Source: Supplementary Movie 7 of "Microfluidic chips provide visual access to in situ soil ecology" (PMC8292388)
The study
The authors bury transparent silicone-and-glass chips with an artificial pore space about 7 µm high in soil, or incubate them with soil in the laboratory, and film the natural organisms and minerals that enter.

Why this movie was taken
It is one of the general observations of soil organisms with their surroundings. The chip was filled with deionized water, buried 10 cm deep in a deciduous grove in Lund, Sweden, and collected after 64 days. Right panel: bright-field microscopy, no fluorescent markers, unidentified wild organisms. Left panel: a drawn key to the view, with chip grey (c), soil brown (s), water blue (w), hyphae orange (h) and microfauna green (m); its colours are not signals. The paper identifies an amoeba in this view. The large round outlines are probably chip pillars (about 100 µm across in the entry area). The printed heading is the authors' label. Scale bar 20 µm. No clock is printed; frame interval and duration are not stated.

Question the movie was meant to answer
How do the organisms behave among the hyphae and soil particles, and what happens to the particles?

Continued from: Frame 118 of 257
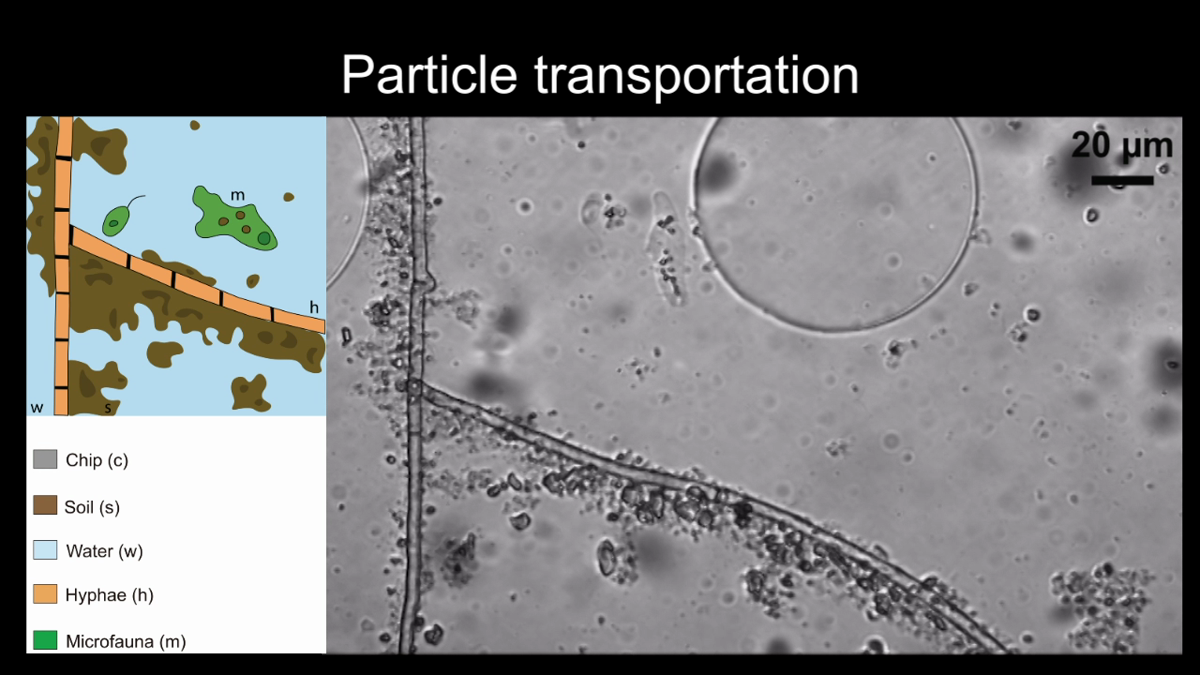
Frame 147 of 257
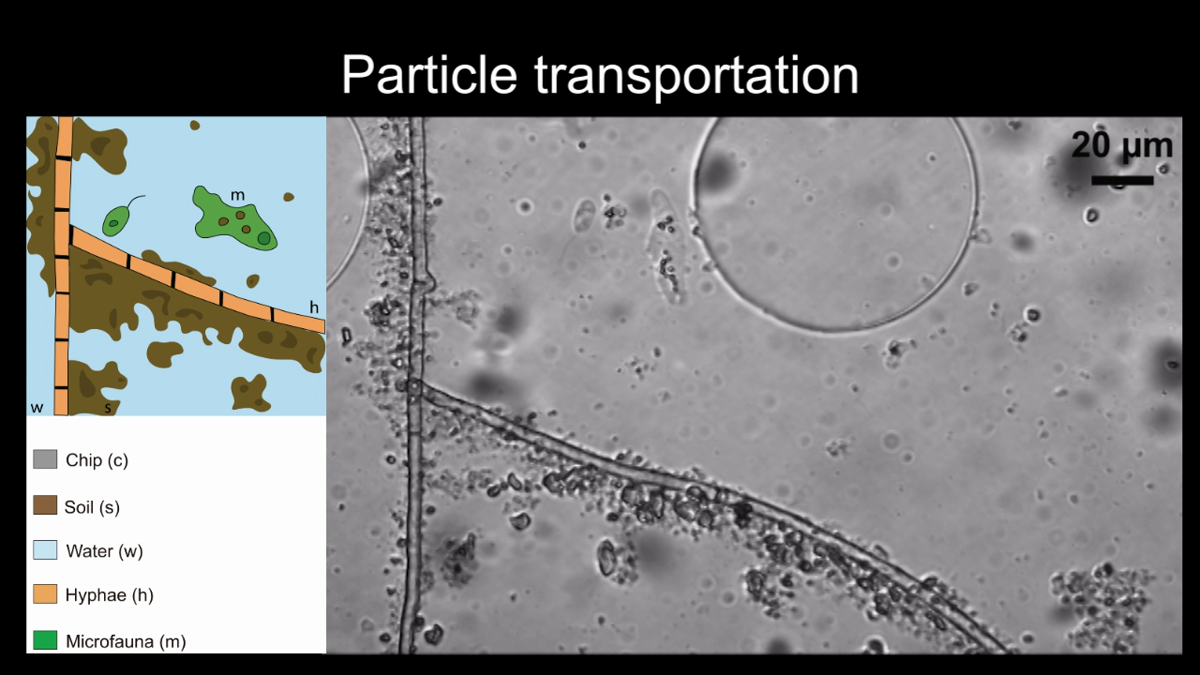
The flagellate re-aims and leaves the grain cluster without any visible load. Early in the interval its thread sweeps from the old course across to the other side, toward open water, while remaining attached at the same end of the cell. The body meanwhile straightens from its curved outline to a slim, upright oval, so the curved outline was probably a roll or bend during the turn. Only afterward does it tilt into line and creep about 3 µm behind the thread, mostly late in the interval. The flagellum therefore reorients first and leads the new course, the same order as in the cell's first turn. The cluster stays in place and no feeding is visible.

In the amoeba, the rear end draws forward by nearly 1 µm and its granules bunch against the stationary middle ones, while the clear lobe gains half a micrometre. Contraction at the rear, probably by actin and myosin, would explain the crowding. The loose grains outside the rear advance by 0.3 to 0.9 µm and are now 2.6 to 4.1 µm from their starting positions. The grain farthest to the pillar side keeps pace with the cell's rear; the others lag. The soil along the hyphae remains fixed.

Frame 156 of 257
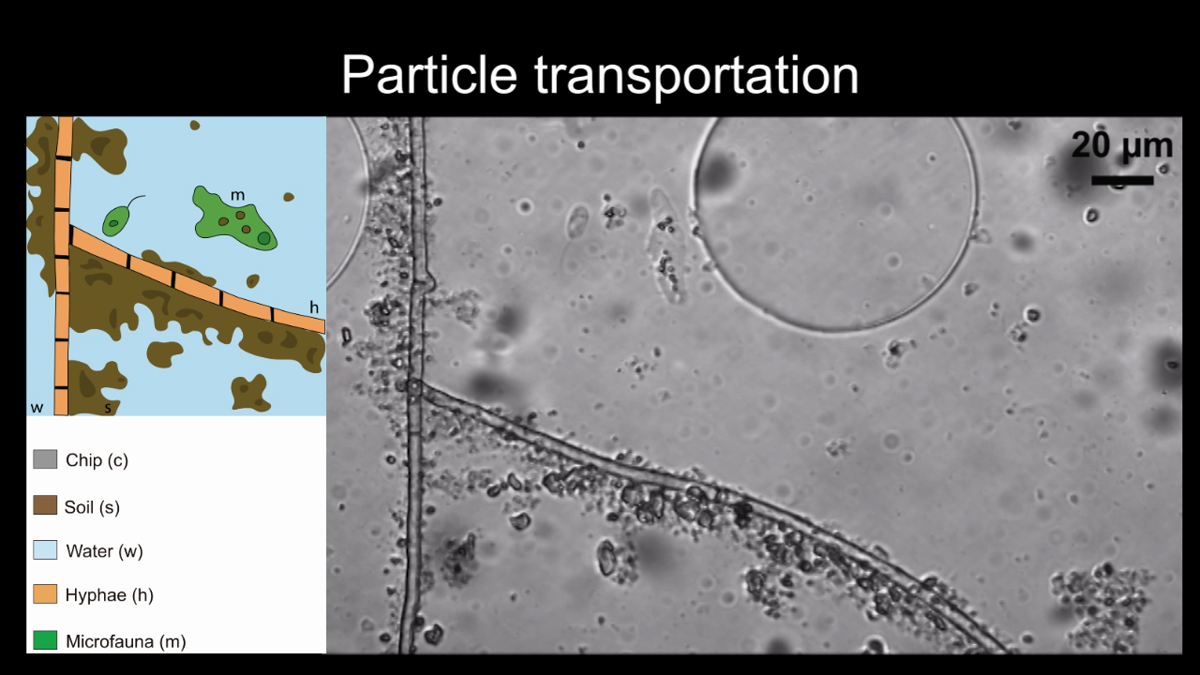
The flagellate commits to its new course, gliding away from the grain cluster with its thread in front. Its body creeps about 3 µm, opening a gap of clear water between it and the grains. The thread curves ahead by about a body length, toward the open space between the hyphae, and had this heading before most of the advance. This supports the earlier reading that the flagellum reorients first and the body follows, whether it pulls the cell or only steers it. The oval body shows fine internal structure that could be vacuoles or other organelles, but nothing identifies it as food taken from the grains.

None of the cluster's grains leave with the cell. Over these few frames the amoeba's clear lobe advances only about 0.4 µm and the granules keep their arrangement. The loose grains behind it creep the same way by 0.1 to 0.2 µm, so the slow joint movement continues. The soil along the hyphae stays put.

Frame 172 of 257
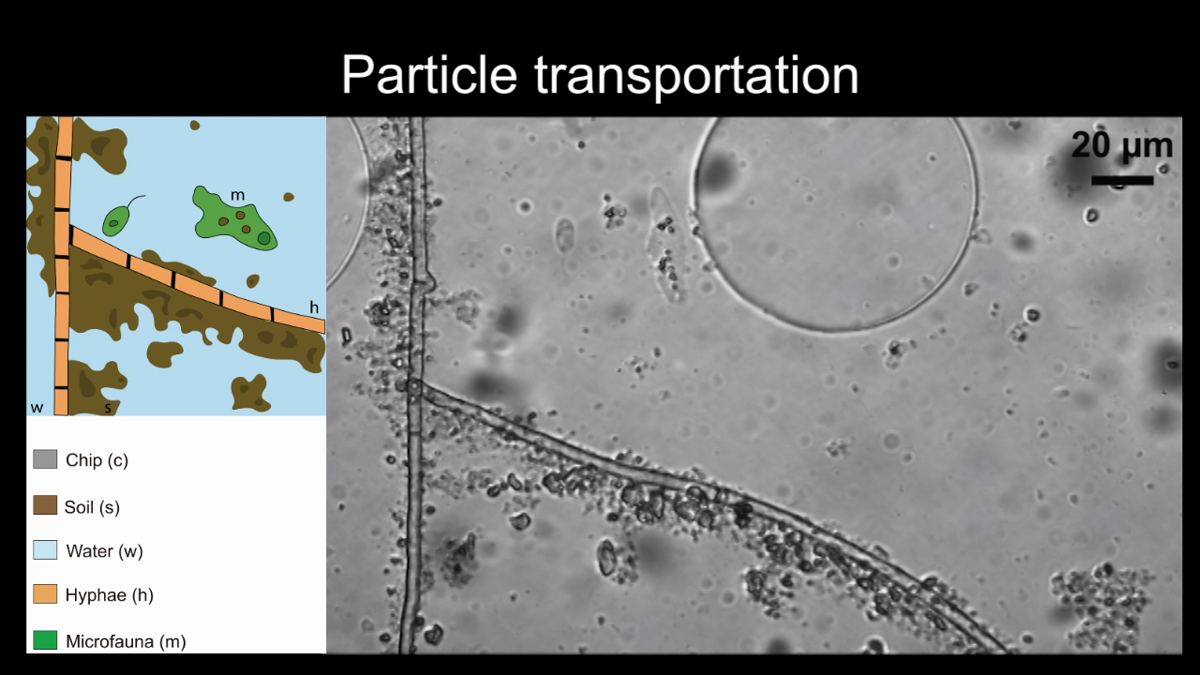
The flagellate continues into open water, now turning as it glides. Its body advances about 6 µm, roughly half its length, in small steps that are largest in the middle and at the end. At first the oval leans along its course, then swings nearly upright while the thread sweeps from one gentle curve to another, so the flagellum is probably moving actively as well as leading.

By the end the body is drifting partly sideways to its thread. This weakens the simple idea that an anchored flagellum tows the cell straight behind it: a slow beat, steering or contact between the body and the surface probably contributes too. A rounded compartment shows inside the cell, perhaps a nucleus or vacuole, but bright-field contrast cannot identify it.

The amoeba's tapered clear lobe gains about half a micrometre and is now more than 6 µm ahead of its start, while the rear has followed by just over 4 µm. The cell is thus about 2 µm longer than at first. The loose grains behind the rear have come 2.8 to 4.7 µm. The hyphal deposits and the cluster the flagellate left remain fixed.

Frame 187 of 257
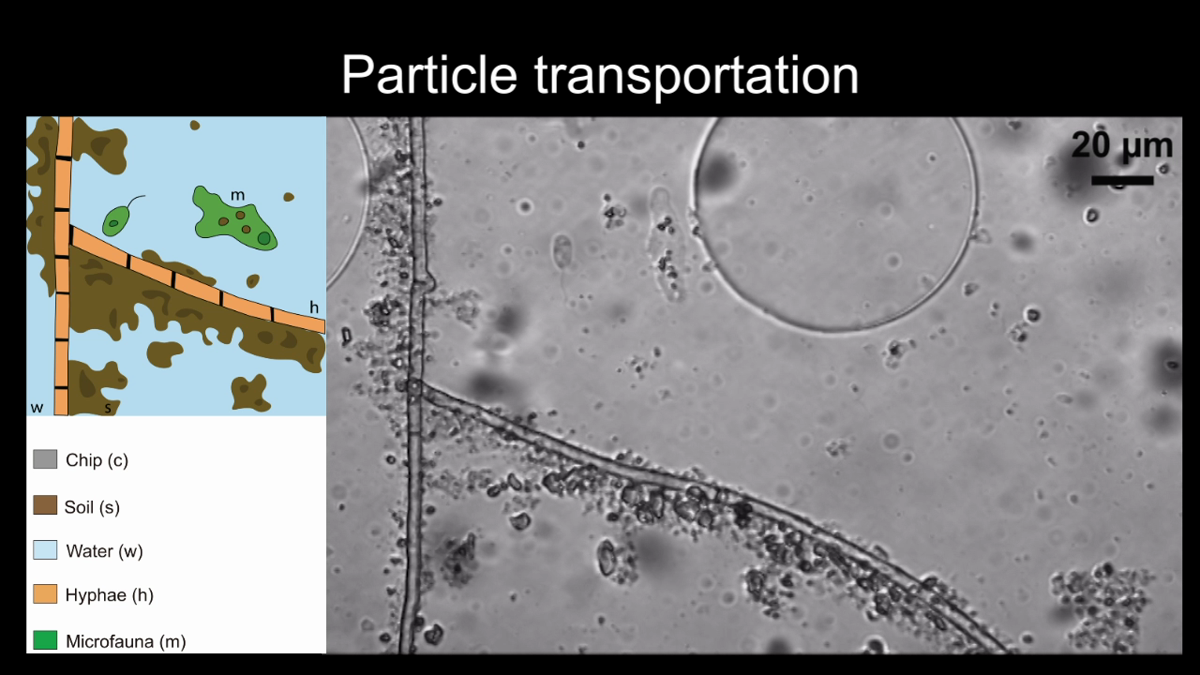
The flagellate straightens out behind its thread and glides farther into open water, so the sideways drift of the last interval looks like part of a turn rather than its usual way of travelling. Its upright body advances 5 to 6 µm, nearly half its length, in small steps. The thread points straight ahead for much of the advance, then bends gently. The realignment brings back the idea of a flagellum towing the cell along a surface, although steering by a slow beat would look similar.

The amoeba's clear lobe stops advancing and changes from a tapered to a blunter, finger-like tip, while the rear end still draws forward by about half a micrometre. The cell therefore begins to shorten again. Its front is probably remodelling its actin-rich outer layer while the rear contracts. The granules do not stream into the lobe. The loose grains outside the rear keep following by 0.1 to 0.4 µm, so their movement goes with the rear of the cell rather than its front. The flagellate's former grain cluster and the hyphal deposits stay in place.

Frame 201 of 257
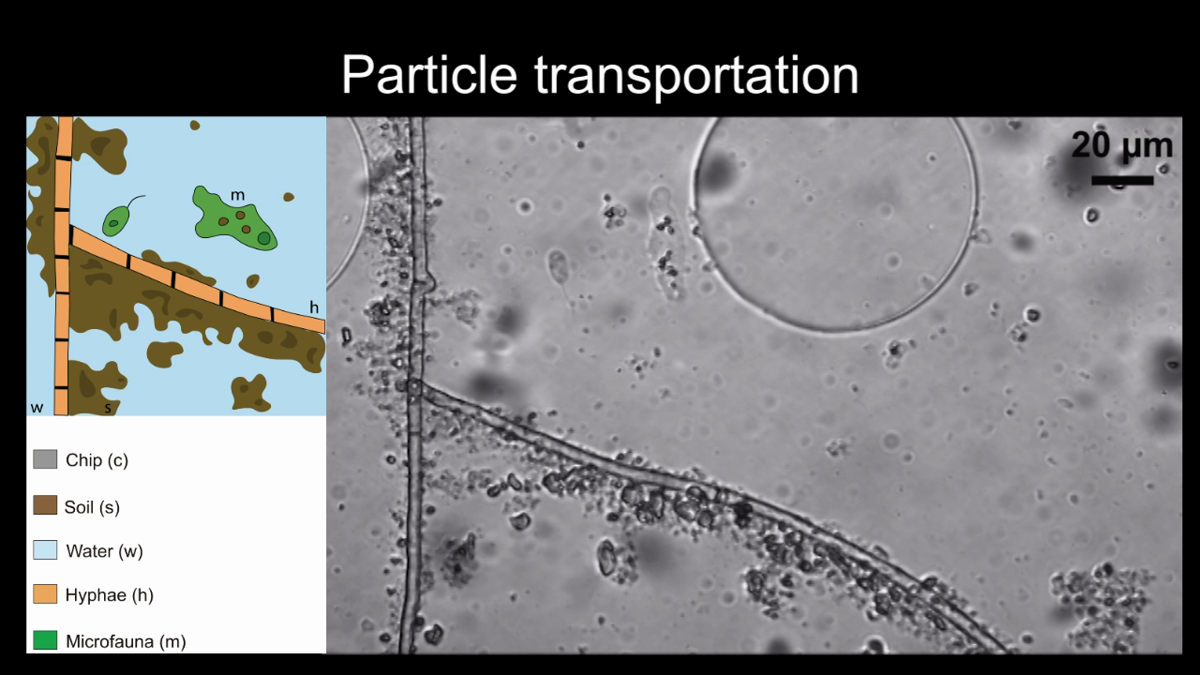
The flagellate keeps gliding toward the branching hypha with its thread in front, tilting as it goes. Its body advances about 5 µm, a little under half its length: almost nothing at first, then in small steps that become larger toward the end. The thread angles to one side and the front of the cell swings the same way, so the body again realigns with its flagellum. Steering through the flagellum, by pulling or by a slow beat, explains this better than passive drift, because particles nearby do not move with the cell.

The thread now passes close to a few tiny particles ahead. They could be bacteria or mineral specks, and they stay in place, so neither capture nor pushing is visible.

The amoeba's clear lobe keeps its blunt tip and hardly advances, but the rear gains another 0.4 µm and its granules press closer to the middle ones. The loose external grains follow by 0.2 to 0.3 µm, now 3 to 5.5 µm from where they began. The amoeba is therefore still moving grains while its front pauses.

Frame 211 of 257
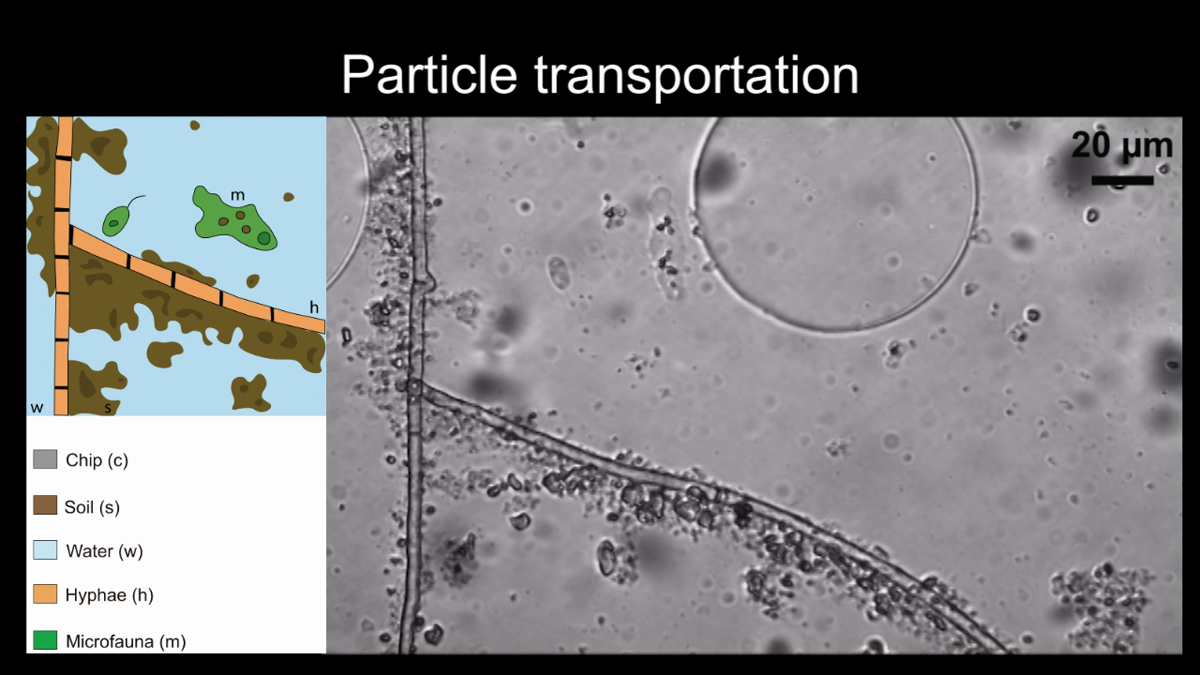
The flagellate slows as its front end nears the few tiny particles ahead. Its body advances only about 2 µm, mostly early in the interval, then barely moves, keeping nearly the same tilt. The thread stays extended ahead, passing beside the specks, so it is not withdrawn as the body slows. Many soil flagellates slow down to handle bacteria they meet on a surface, so it may be probing here. A pause between gliding steps is just as likely, since the cell has stopped and restarted before in open water. The specks neither shift nor disappear, so no capture is visible.

The amoeba's blunt, clear lobe does not advance and its granules keep their order, while the rear edges forward by about 0.3 µm. Most of the loose grains outside it move by about 0.2 µm, but one hops 0.6 µm after lagging behind. Such a catch-up suggests a grain that sticks to the glass and is then pulled free, which favours a pulling link to the amoeba over a smooth water current.

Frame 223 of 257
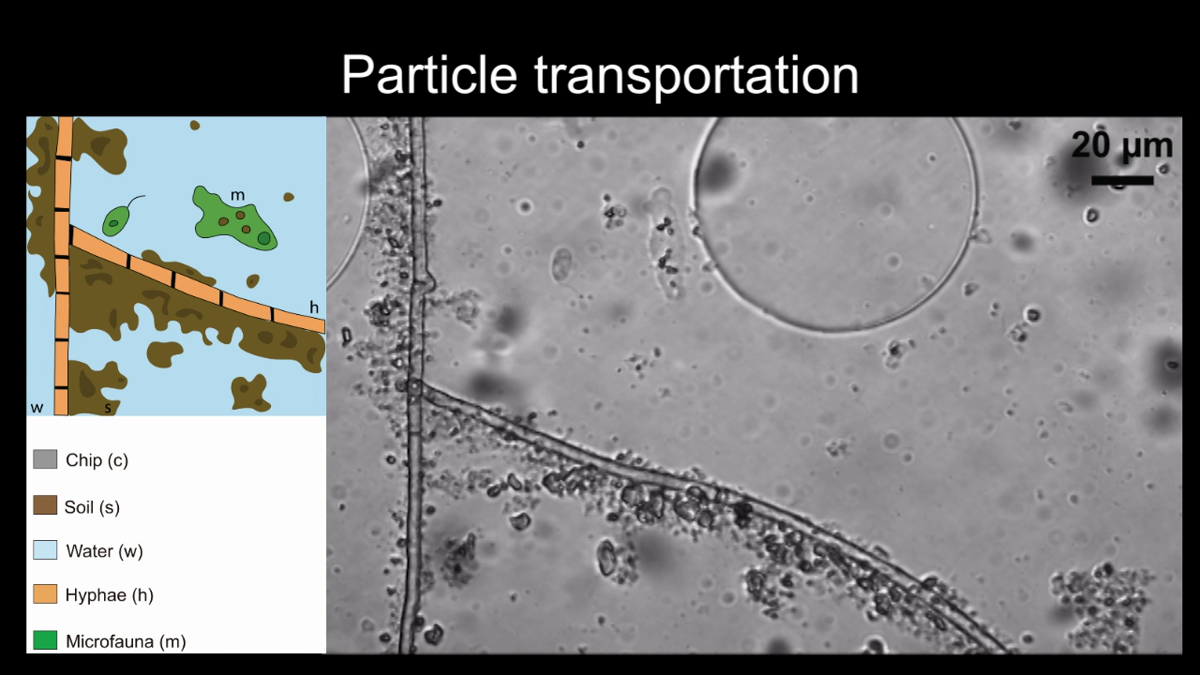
The flagellate breaks off its approach and backs away from the tiny particles, with its thread still extended toward them. Its body retreats about 2 to 3 µm, roughly a fifth of its length, mostly in the first half of the interval, while swinging from a tilt to nearly upright. The thread bends near its base as the body pulls back, but keeps pointing past the specks. The cell therefore moves backward without first turning its flagellum around, as it did when it backed up beside the grain cluster.

These reversals weaken a purely towing role. In gliding *Chlamydomonas*, cells with a single flagellum normally travel only with it in front, pulled by dynein (PMC3679542), so that mechanism alone would not explain backing up. A reversed beat, or motion of the body against the surface, could contribute. The specks stay behind, so no capture is visible.

The amoeba's front does not advance, but its rear and the loose grains behind it creep forward by another 0.2 to 0.3 µm. The hyphal deposits stay fixed.

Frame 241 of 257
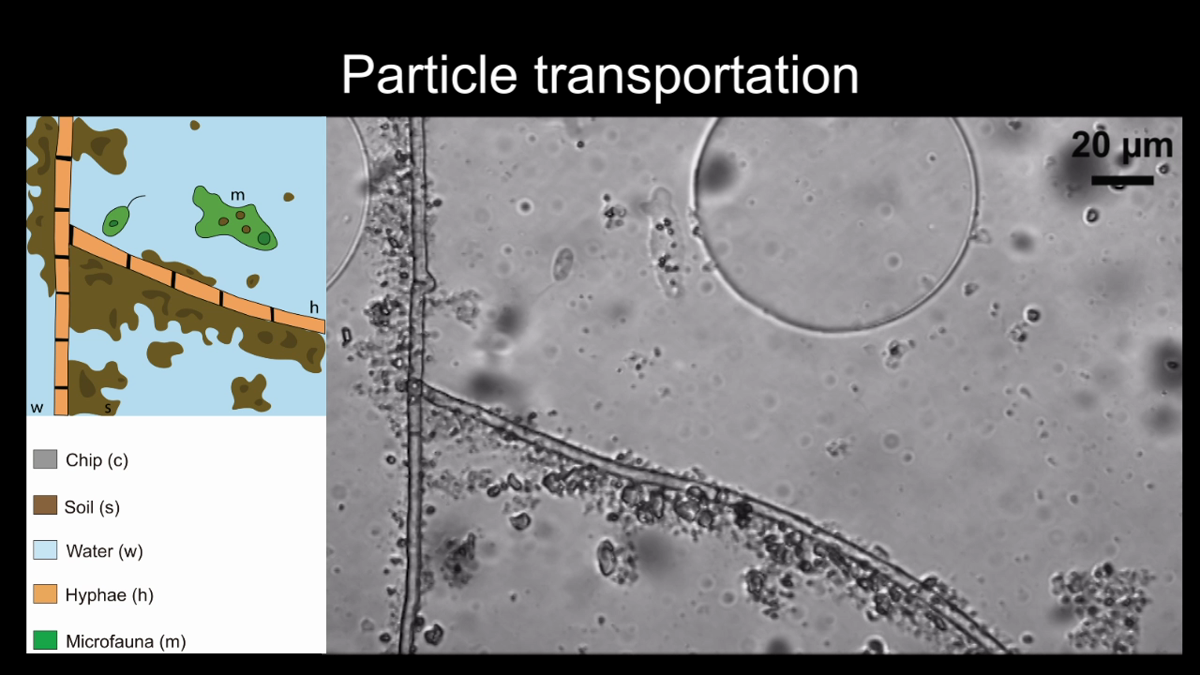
The amoeba sends a granule forward through its interior, while the flagellate re-aims nearby. The granule separates from the middle group and moves about 2.4 µm toward the front through otherwise clear cytoplasm, although its neighbours stay behind. Its travel shows that the granule is carried by the cell's own contents, by streaming or motor-driven transport, rather than sitting on the glass. The clear lobe hardly advances, but the rear and the loose grains outside it move forward by another 0.3 to 0.5 µm.

The flagellate's body stays within about a micrometre of one spot. Early in the interval its thread swings quickly from the side of the tiny particles toward the upright hypha, extending in a gentle curve about one and a half body lengths long. The oval body then tilts into line with it and shifts slightly that way. As at the grain cluster, the flagellum reorients first, so the recent retreat looks like the first half of a back-up-and-turn. Such behaviour lets many microbes sample new directions; whether this cell is avoiding the specks or searching at random is unknown. The specks and the hyphal deposits stay put.

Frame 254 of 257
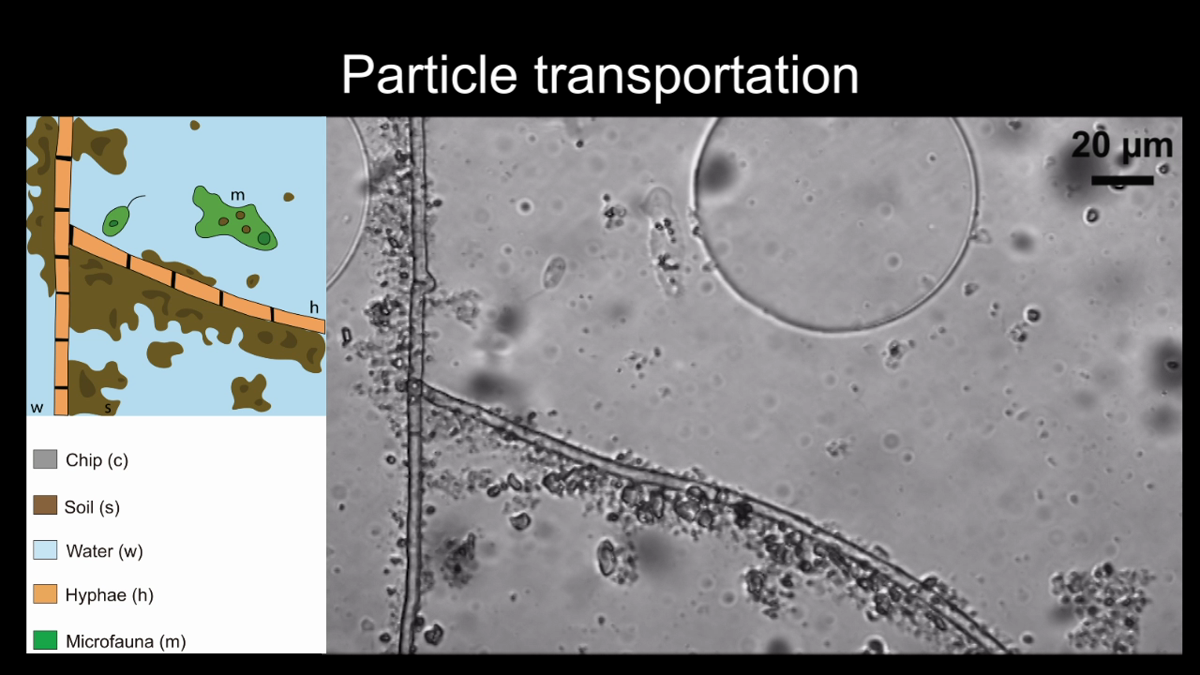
The flagellate completes its back-up-and-turn by setting off behind the re-aimed thread, toward the upright hypha near the junction. Its body advances about 4 µm, roughly a third of its length: it creeps, almost pauses midway, then moves faster while tilting further into line with the thread, which stays ahead throughout. This is the same order as at the grain cluster, with the flagellum turning first and the body following, so it supports flagellar steering, though pulling and slow beating remain indistinguishable.

In the amoeba, the granule that left the middle group moves a further 1.6 µm and reaches the front group, so the cell carries inclusions forward one at a time as well as with its whole body. The clear lobe looks rounder and broader, perhaps from cortical remodelling, without granules streaming into it. The loose grains behind the rear creep on by 0.1 to 0.3 µm and now lie roughly 4 to 7 µm from their starting positions, against 6.5 µm for the rear itself. Particle transport is thus visible outside the cell as well as inside. The hyphae still retain their soil. Beyond the pillar, the small third protist darts between grains again.

